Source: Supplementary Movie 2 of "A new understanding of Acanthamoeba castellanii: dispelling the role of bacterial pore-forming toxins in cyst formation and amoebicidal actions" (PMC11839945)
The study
The authors expose the free-living amoeba Acanthamoeba castellanii (ATCC 30010) to many bacterial species, some of which make pore-forming toxins, and measure cyst formation, cell shape, motility and death, comparing the amoeba with mammalian macrophages. The amoeba can be an active trophozoite or a dormant, walled cyst.

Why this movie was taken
It is one of four movies, each with a different bacterium, used for single-cell tracking. Here the amoebae are infected with Ralstonia eutropha H16, a soil and water bacterium, at 200 bacteria per amoeba in a salt solution for about two days before filming (45 h in the methods, 48 h in the legend). Imaging is label-free holographic microscopy (HoloMonitor M4), shown as one tilted 3D view. Colour gives optical thickness, not a stain: red is lowest, through black and grey to white, the thickest (bar -2.4 to 15.9 µm). One image every 2 min for 3 h, 91 frames, at room temperature; printed clock 0:00 to 3:00 hrs. Scale bar 200 µm.

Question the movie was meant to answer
What shape and thickness do the amoebae have with this bacterium, and how much, if at all, do they move over 3 h?

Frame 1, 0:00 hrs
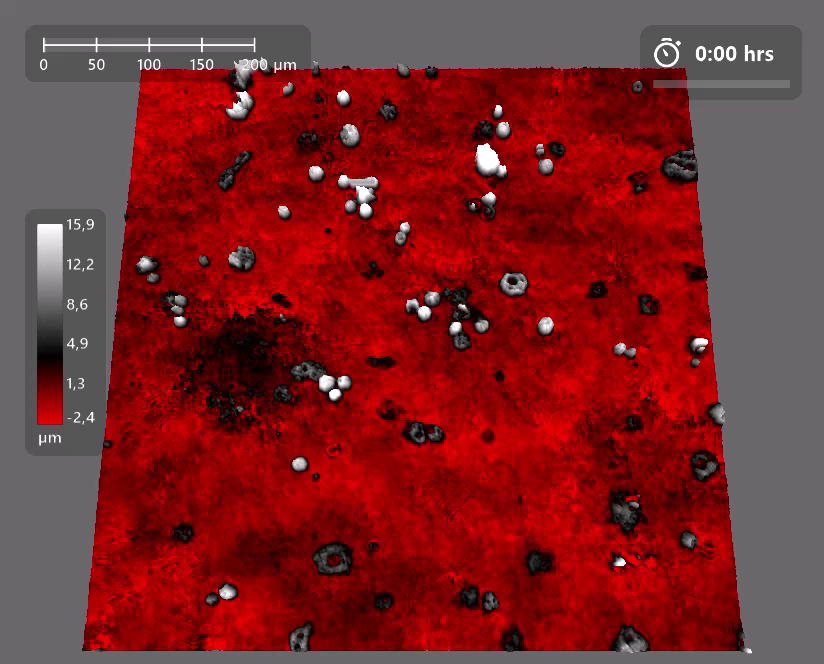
Acanthamoeba castellanii lives as either a feeding trophozoite or a dormant cyst. The trophozoite crawls by actin-driven protrusion, engulfs bacteria into food vacuoles and expels excess water through a contractile vacuole. Under starvation or other stress it rounds up, loses water and builds a double, cellulose-containing wall. Here *Ralstonia eutropha* could be prey, a stressor or nearly neutral, and the salt solution offers little other food. Tracking will test which cells still crawl and change shape.

After about two days together, the amoebae are in mixed states. Many are compact, smooth and round, roughly 10–16 µm across and near the top of the thickness scale, alone or in groups, from pairs to a far-side cluster of at least five. These are probably cysts, or cells rounding toward encystment, because dense cytoplasm and a wall raise optical thickness as well as height does. Rounded trophozoites would look similar, since the wall itself is not resolved. Other amoebae lie flat and irregular, up to about 35 µm wide and mostly about 4–9 µm in optical thickness, as expected of attached trophozoites; one already touches a tight trio of compact cells. Several surround a low-thickness centre, perhaps a large watery vacuole, although a phase-reconstruction error could also produce it. The faintest, ragged bodies may be very thin cells or remnants of dead ones. Individual bacteria are not resolved, and motility cannot be judged from one frame.

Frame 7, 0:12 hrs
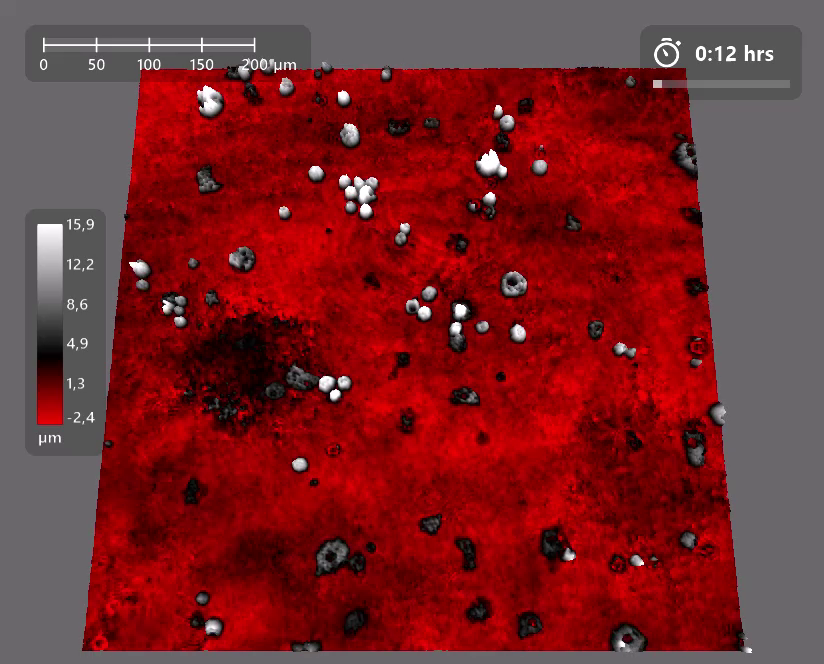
The flat amoebae are crawling, so much of this population is still active trophozoites after two days with *Ralstonia*. Two that lay side by side separate within the first few minutes. One travels roughly 80 µm or more by 0:12 (about 7 µm/min, approximate in this tilted view), while its neighbour goes a shorter way in another direction. Their outlines lengthen, broaden and turn as they go, as expected if actin pushes the front forward while the rear detaches. Some faint, ragged bodies also travel, so those are thin living cells, not the dead remnants I suggested.

Most compact cells, including the tight trio, hold their shape and position, which fits cysts but does not prove a wall. A few do move: one rounded cell shifts steadily about 25 µm toward the central cluster and another, near the front, about 30 µm. Either could be a rounded trophozoite creeping or a loosely attached cyst being carried. Two ring-shaped cells keep their low centres and barely move. That persistence argues against a single-frame error, but a consistent phase error remains possible.

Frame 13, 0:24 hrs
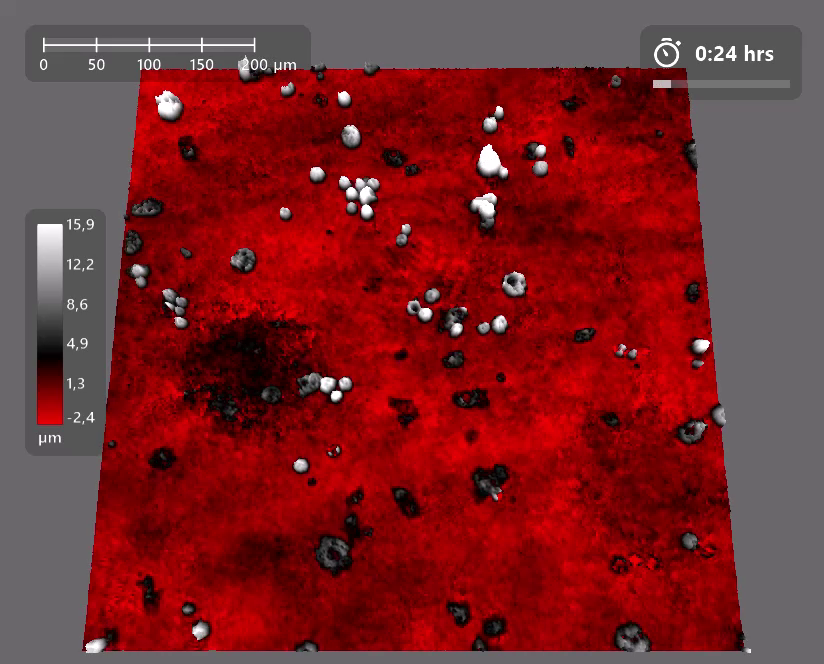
The active trophozoites keep crawling, and contact does not stop them. In the lower half of the field, two flat cells meet, touch for about 4 min (0:14–0:18), then move apart in different directions as two cells, with no sign of fusion. Another travels about 80 µm, again near 7 µm/min, with a small, optically thick body following at its rear. It is probably towing an attached cyst or debris on its sticky tail (uroid), although a thick part of the cell itself could look the same.

Near the far left, a very thick body shifts steadily by roughly 40 µm, so thickness alone does not identify a dormant cyst; it may be a rounded trophozoite or a carried clump. The tight trio and the larger cluster stay put, as cysts would.

One small, nearly stationary cell flips between solid and ring-like within 2 min, most likely a phase error, so some of the faint rings may be compact cells rather than thin ones.

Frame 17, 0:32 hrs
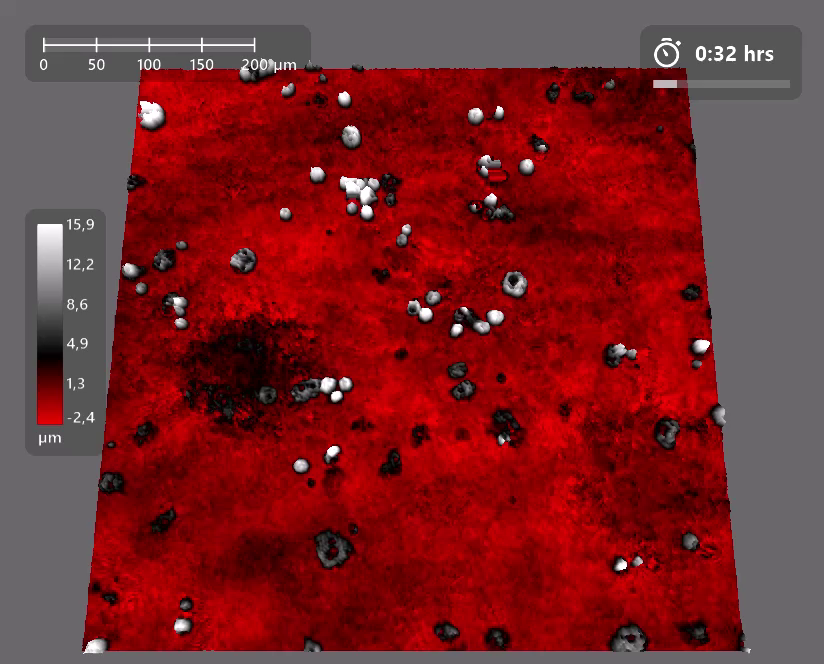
The trophozoites keep crawling, and several are now working against compact cells rather than open substrate. Right of centre, a flat cell barely moves at first, then speeds up and reaches two small compact cells, touching them by 0:32 with no visible engulfment. In the central cluster, a trophozoite stretches to the small compact cell beside it. The thick round cell just outside shifts by about 10 µm, but it is the one that has been approaching since 0:00 and the trophozoite does not visibly touch it, so this continues its own slow travel rather than showing a push. The trophozoite with the trailing thick body travels roughly 60 µm or more, still carrying it at the rear as its direction changes, which favours towing.

In the upper half, a very thick clump resolves into compact cells and a trophozoite spreading away from them, so its earlier height probably combined stacked or touching cells with phase error. Toward the lower right, ragged patches become two compact bodies within minutes, again most likely a phase error, so single-frame counts of cell states are unreliable. The tight trio remains still.

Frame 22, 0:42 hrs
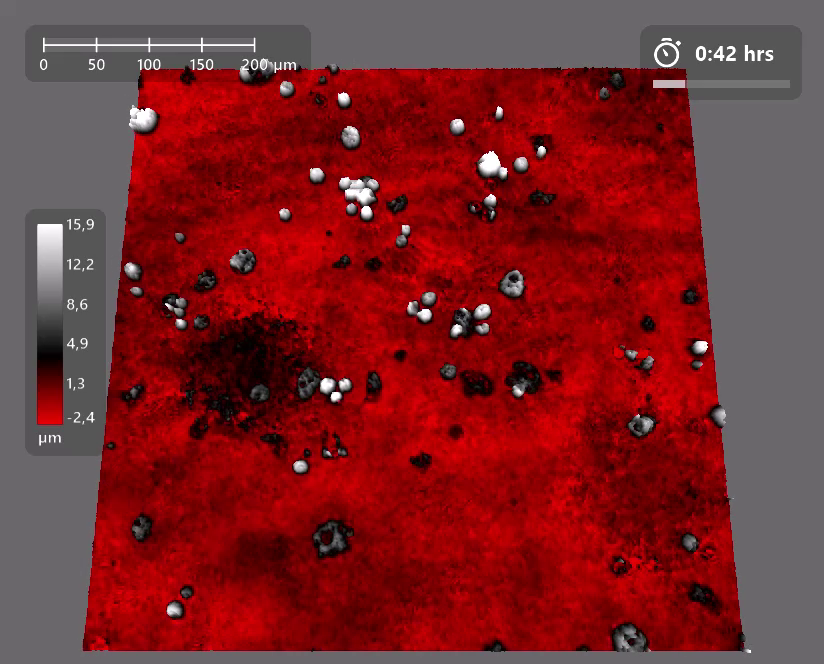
The fast trophozoites keep up their pace: one crawls about 80 µm toward the still tight trio, and the cell with the thick body covers some 55 µm with it still at the rear.

In the central cluster, the stretched trophozoite draws back. The thick round cell outside it steps about 10 µm inward between 0:34 and 0:36, then slows. No protrusion is seen joining the two, and this cell was moving the same way before the trophozoite reached out, so its slow travel explains the step without pulling. The trophozoite right of centre moves off the two small compact cells, which remain, so contact did not end in engulfment.

Just right of the midline, one of two adjacent flat cells draws into a small, thicker, rounder body over about 6 min, while its neighbour spreads thin. Encystment takes many hours, so this is probably reversible loss of spreading, and compactness alone does not mark a cyst.

A ring-like cell toward the right creeps about 25 µm and changes outline, showing that at least some ring-like cells are living trophozoites. Its persistent low centre could still be a vacuole or phase error.

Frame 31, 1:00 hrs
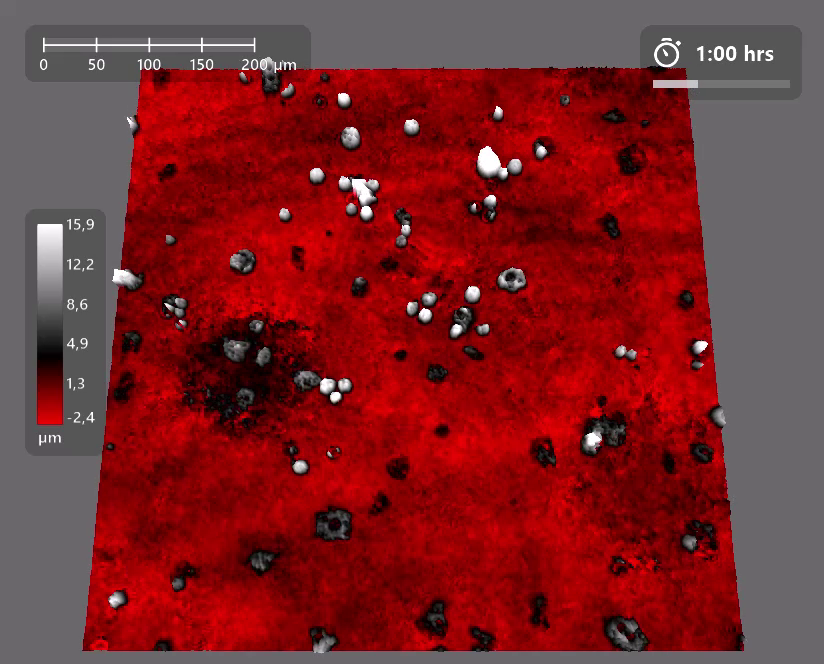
The population is still motile, and several compact cells move too. Toward the far side, a smooth, thick, round cell travels steadily about 45 µm (roughly 2.5 µm/min), and another at lower left shifts a similar distance, fastest near the end. In the central cluster, the slowly travelling round cell moves some 20 µm away from the adjoining trophozoite. These cells, and several small low bodies, all head broadly the same way, whereas crawling trophozoites head in every direction. A weak common drift may therefore be rolling loosely attached bodies past anchored neighbours, although rounded trophozoites creeping slowly remain possible.

The cell that rounded up earlier becomes thinner and darker again, supporting reversible spreading over encystment. Its flat neighbour lingers, then crawls some 90 µm away. Another trophozoite at lower left covers about 110 µm.

The towing trophozoite meets the ring-like cell that crept toward it. A very thick body appears at their contact, but whether it is the ring-like cell or towed cargo is unclear. The tight trio remains still.

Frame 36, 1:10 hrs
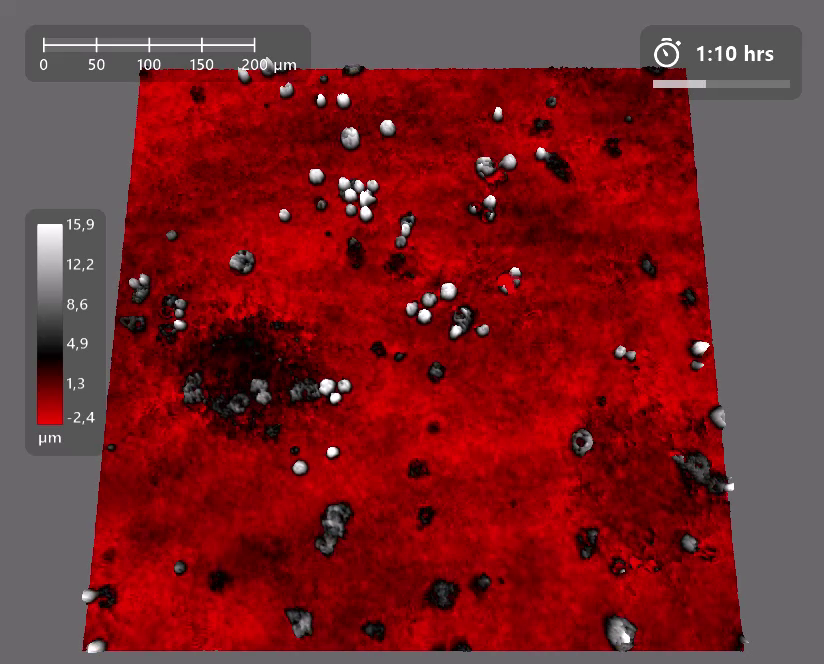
The trophozoites remain motile, and contact between them again ends in separation. The towing trophozoite pulls free of the ring-like cell by 1:02–1:04 and crawls some 90 µm away, with a small body still trailing on its rear, which further supports towing. The ring-like cell stays behind with its low centre, so the very thick body at their contact was probably mostly this cell, its height exaggerated by phase error. Another trophozoite nearby travels steadily about 90–100 µm, slightly faster than earlier cells. In the near half, a flat amoeba crawls about 60 µm and makes contact with the large ring-like cell by 1:10.

In the central cluster, the round cell that had moved away from its trophozoite neighbour goes on about 25 µm toward other compact cells with no visible pusher, and the far-side round cell also continues at roughly 2.5 µm/min. Both still head the same way as the other slow bodies, so creeping as rounded trophozoites and being carried by a weak drift remain equally possible.

Left of centre, flat amoebae rearrange and one presses against the tight trio, which still does not move. The very thick far-side body drops to moderate thickness between 1:08 and 1:10, too abruptly to be trusted as flattening.

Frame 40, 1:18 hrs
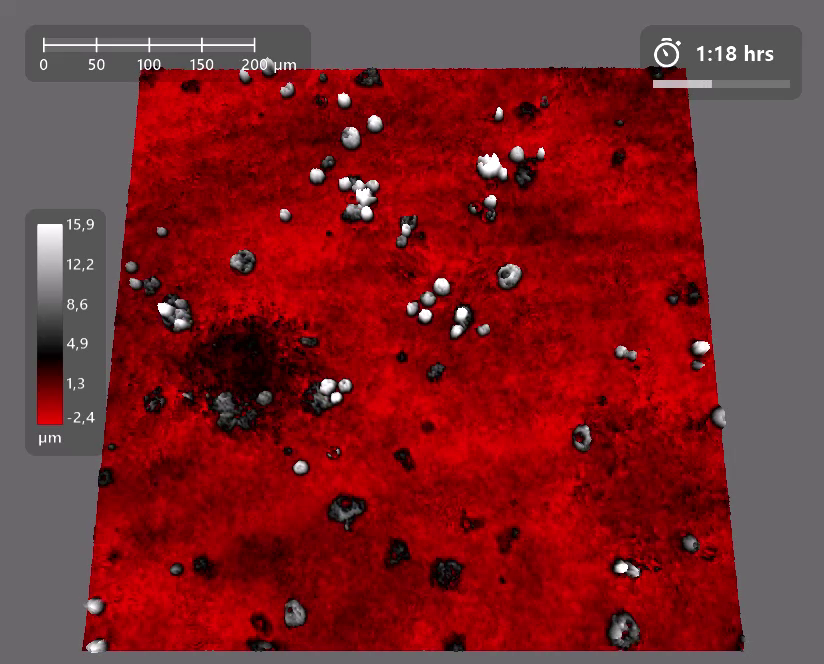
The trophozoites remain motile and again break contact. In the near half, the amoeba that had just reached the large ring-like cell draws out from it by 1:12, joined only by a thin strand. They are apart by 1:16; the smaller crawls roughly 55 µm in 6 min while the ring-like cell mostly stays, keeping a short tail. Opposed actin-driven crawling probably stretched an adhesive tether until it gave way. Because the two arrived separately minutes earlier, this is not late cytokinesis. Another trophozoite, at far left, crawls into a compact group. The towing trophozoite leaves the field at the right edge by 1:16 with its thick body still at the rear, so its loss is not death.

A trophozoite keeps pressing on the trio, which does not move. One trio member vanishes at 1:14 and returns intact at 1:16, clearly a phase error. The lone compact cell nearby, which has switched repeatedly between solid and ring-like since the first minutes without moving, is a broken ring again from 1:12 to 1:18, so the same error is far likelier than lysis. The far-side round cell keeps moving at about 2 µm/min.

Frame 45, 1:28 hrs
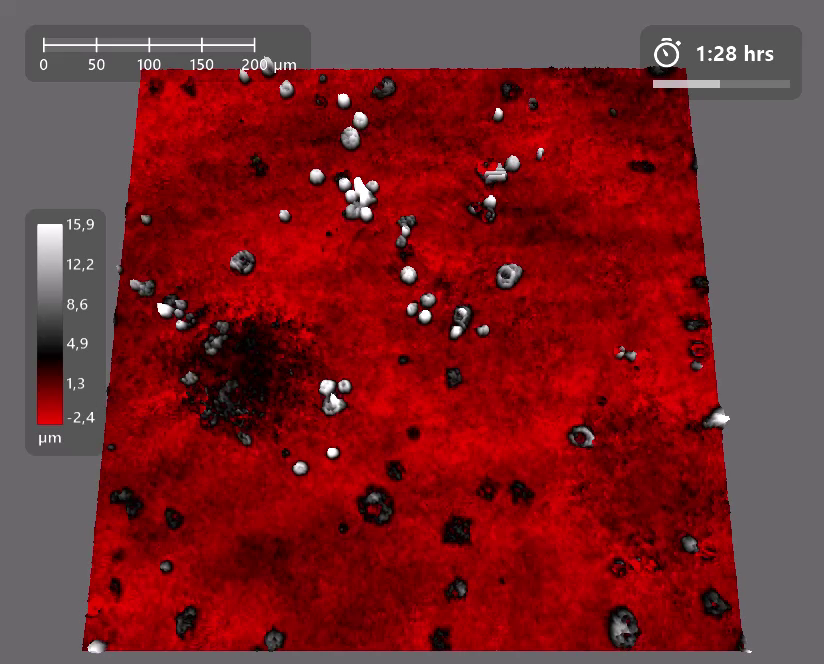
The trophozoites remain fully motile, and meeting another cell still only redirects or delays them. In the near half, two flat amoebae come close around 1:22 and pass each other; one covers about 65 µm by 1:28, near the usual 6–7 µm/min, with no fusion or pause. Left of centre, another crawls roughly 85 µm and ends beside an amoeba. The large ring-like trophozoite draws in its short tail and moves on by 1:22, uncovering a small low body. A similar body lay beside this cell until about 0:38 and was then covered as it crept forward, so this is probably loose debris or a small cell it passed over, not a piece of its tail.

In the central cluster, the slowly travelling thick round cell leaves its stationary neighbours, going about 35–40 µm, unlike a firmly attached cyst. The trophozoite against the trio draws up more compactly, while the trio holds its place.

The flickering lone cell is again solid and compact by 1:22, ruling against lysis. The striped collapse of the far-side clump at 1:28 is likewise a phase error, not death.

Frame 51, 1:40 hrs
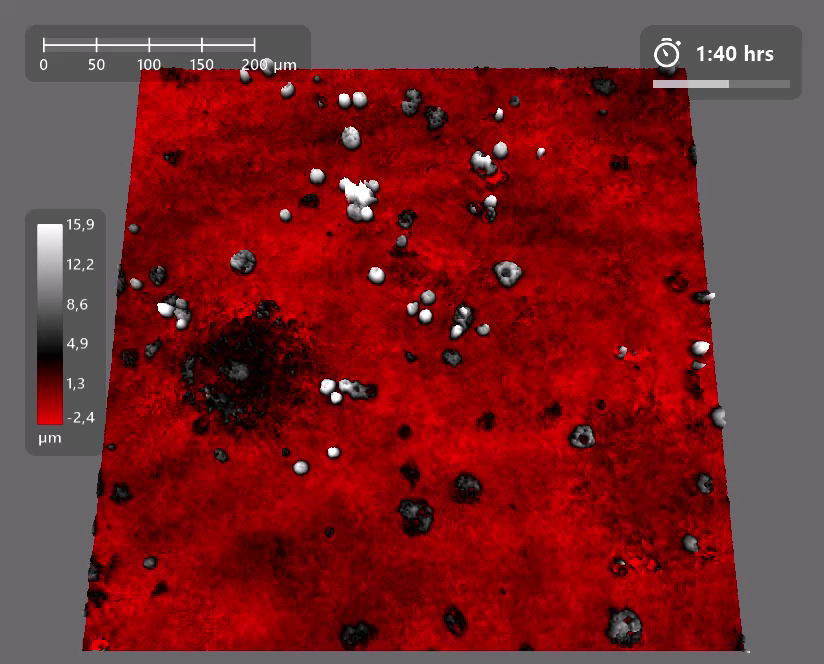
The trophozoites still crawl at undiminished speed, and one now works its way around an obstacle instead of stalling. The amoeba pressed against the tight trio slides along its edge from about 1:34 and is drawn out beside it by 1:40. All three compact cells stay put and are not engulfed, which favours firmly anchored, possibly encysted cells, although no wall is resolved.

Right of centre, two thin trophozoites crawl roughly parallel toward the far side, one covering about 70–90 µm (near the usual 6–7 µm/min). The large ring-like trophozoite is slower, moving roughly 40 µm. Its low centre shifts, shrinks and breaks up as it goes, so it is not a fixed structure; changing vacuoles or phase error could explain this.

The round cell that left the central cluster goes on about 30 µm, and the far-side round cell comes to lie beside another. Whether such cells creep as rounded trophozoites or are loosely attached and carried is still unresolved. The far-side clump reappears by 1:30, confirming that its collapse was a phase error.

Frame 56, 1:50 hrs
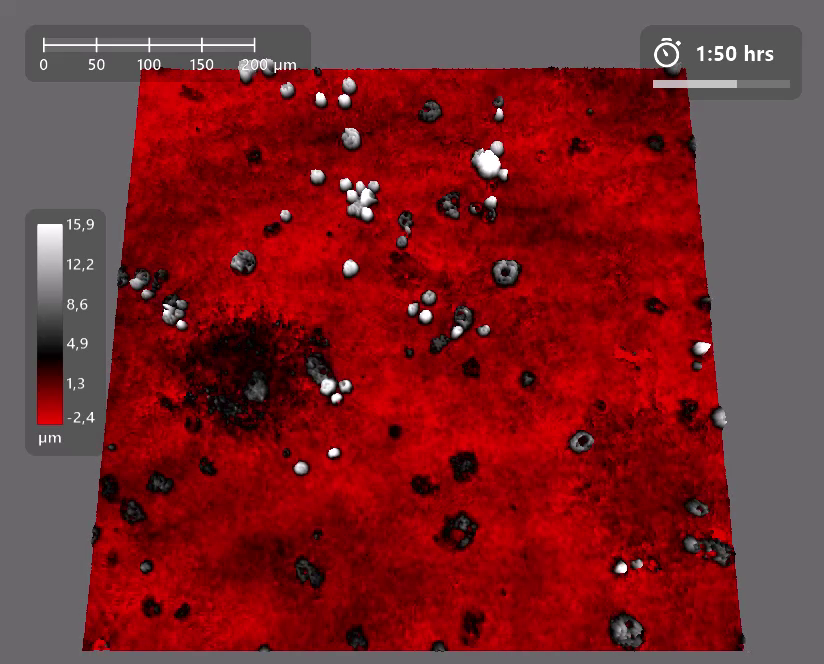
The trophozoites remain motile, and one now crawls around a cluster of compact cells. The amoeba beside the tight trio shortens, passes along its far side by 1:46 and stretches out beyond the opposite flank by 1:50. All three trio members hold position and remain outside it, consistent with firm anchorage; the amoeba probably keeps gripping and releasing its neighbours as actin reshapes its front.

Toward the far side, two neighbouring trophozoites separate: one travels roughly 85–100 µm while the other moves only a little. Another near the front covers at least 75 µm, whereas the large ring-like trophozoite remains slower, at about 40 µm. The round cell that left the central cluster creeps another 25 µm, again unlike an anchored cyst.

Left of centre, a thicker amoeba moves about 25 µm across a broad, thin granular patch that stays put. The patch is therefore not its spread cytoplasm; debris, bacteria or background phase error could produce it.

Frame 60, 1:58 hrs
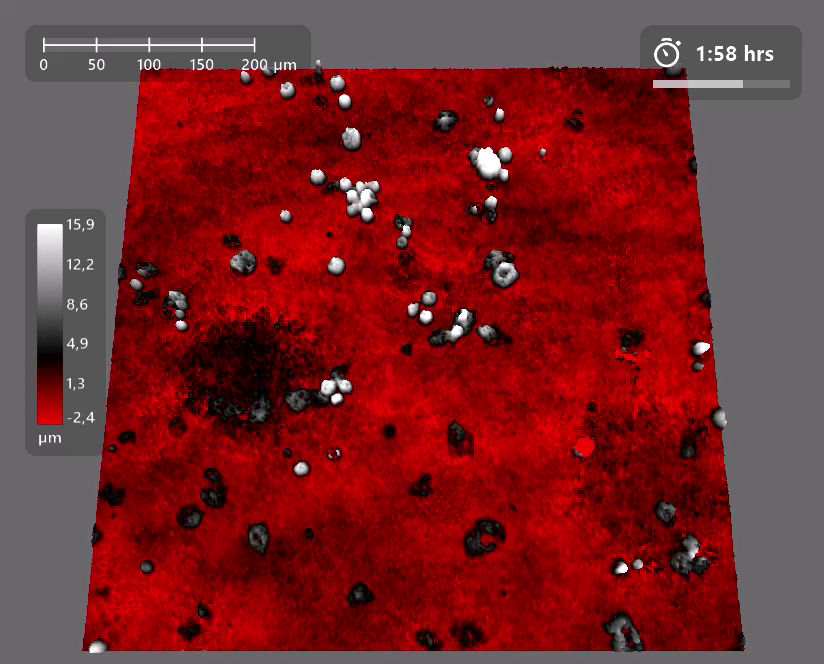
The trophozoites remain motile, and several now converge on rounder neighbours. Two thin amoebae crawl from open substrate to the central cluster: one reaches its edge, and the other covers roughly 50–60 µm to press against an outlying compact cell. Farther back, another travels about 70–80 µm until it abuts a stationary ring-like cell. Chance encounters explain this as well as attraction would, and no engulfment is visible. In the near half, a trophozoite crosses about 60 µm of open substrate, still at 7–8 µm/min, while the large ring-like one drifts only some 25 µm.

The trio still does not move. The amoeba beside it appears to pull away toward the granular patch, still joined by a thin extension, as another thin body appears on the far side.

One nearly stationary ring-like cell loses part of its signal at 1:56 and most of it by 1:58, leaving a low disc. A phase error is likelier than lysis, because a lone compact cell that broke up and recovered earlier fragments again here; later frames must decide.

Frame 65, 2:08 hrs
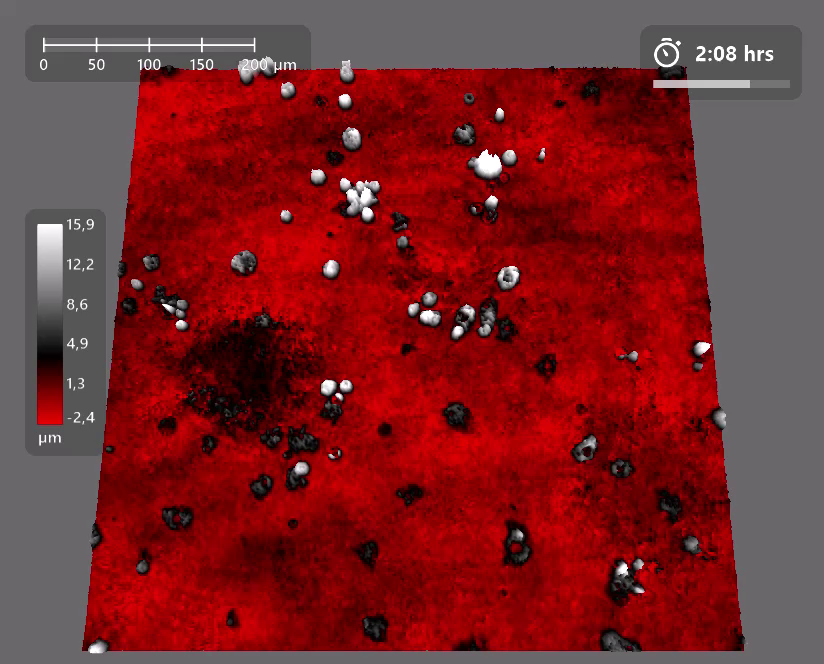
The trophozoites keep crawling, and contact still only delays them. The amoeba joined to the tight trio by a thin extension is free by 2:02 and draws away, as if its adhesive tail had let go. The trio holds position, although another thin amoeba now lies against its front member. In the near-left area, two amoebae meet around 2:02 and continue in opposite directions. Another crosses roughly 80 µm to press against a lone compact cell, still at about 8 µm/min.

The trophozoite that abutted a ring-like cell leaves it behind and crawls about 50 µm into the central cluster. There, a thin amoeba becomes shorter and thicker against a compact cell, probably through reversible loss of spreading, although contact can distort phase. The large ring-like trophozoite moves only about 30 µm. No engulfment is resolved.

The cell that had become a low disc is ring-like again at 2:00, disappears briefly at 2:06 and returns by 2:08, so it did not lyse. The fragmented compact cell likewise becomes whole for one frame, then breaks up again, confirming phase error.

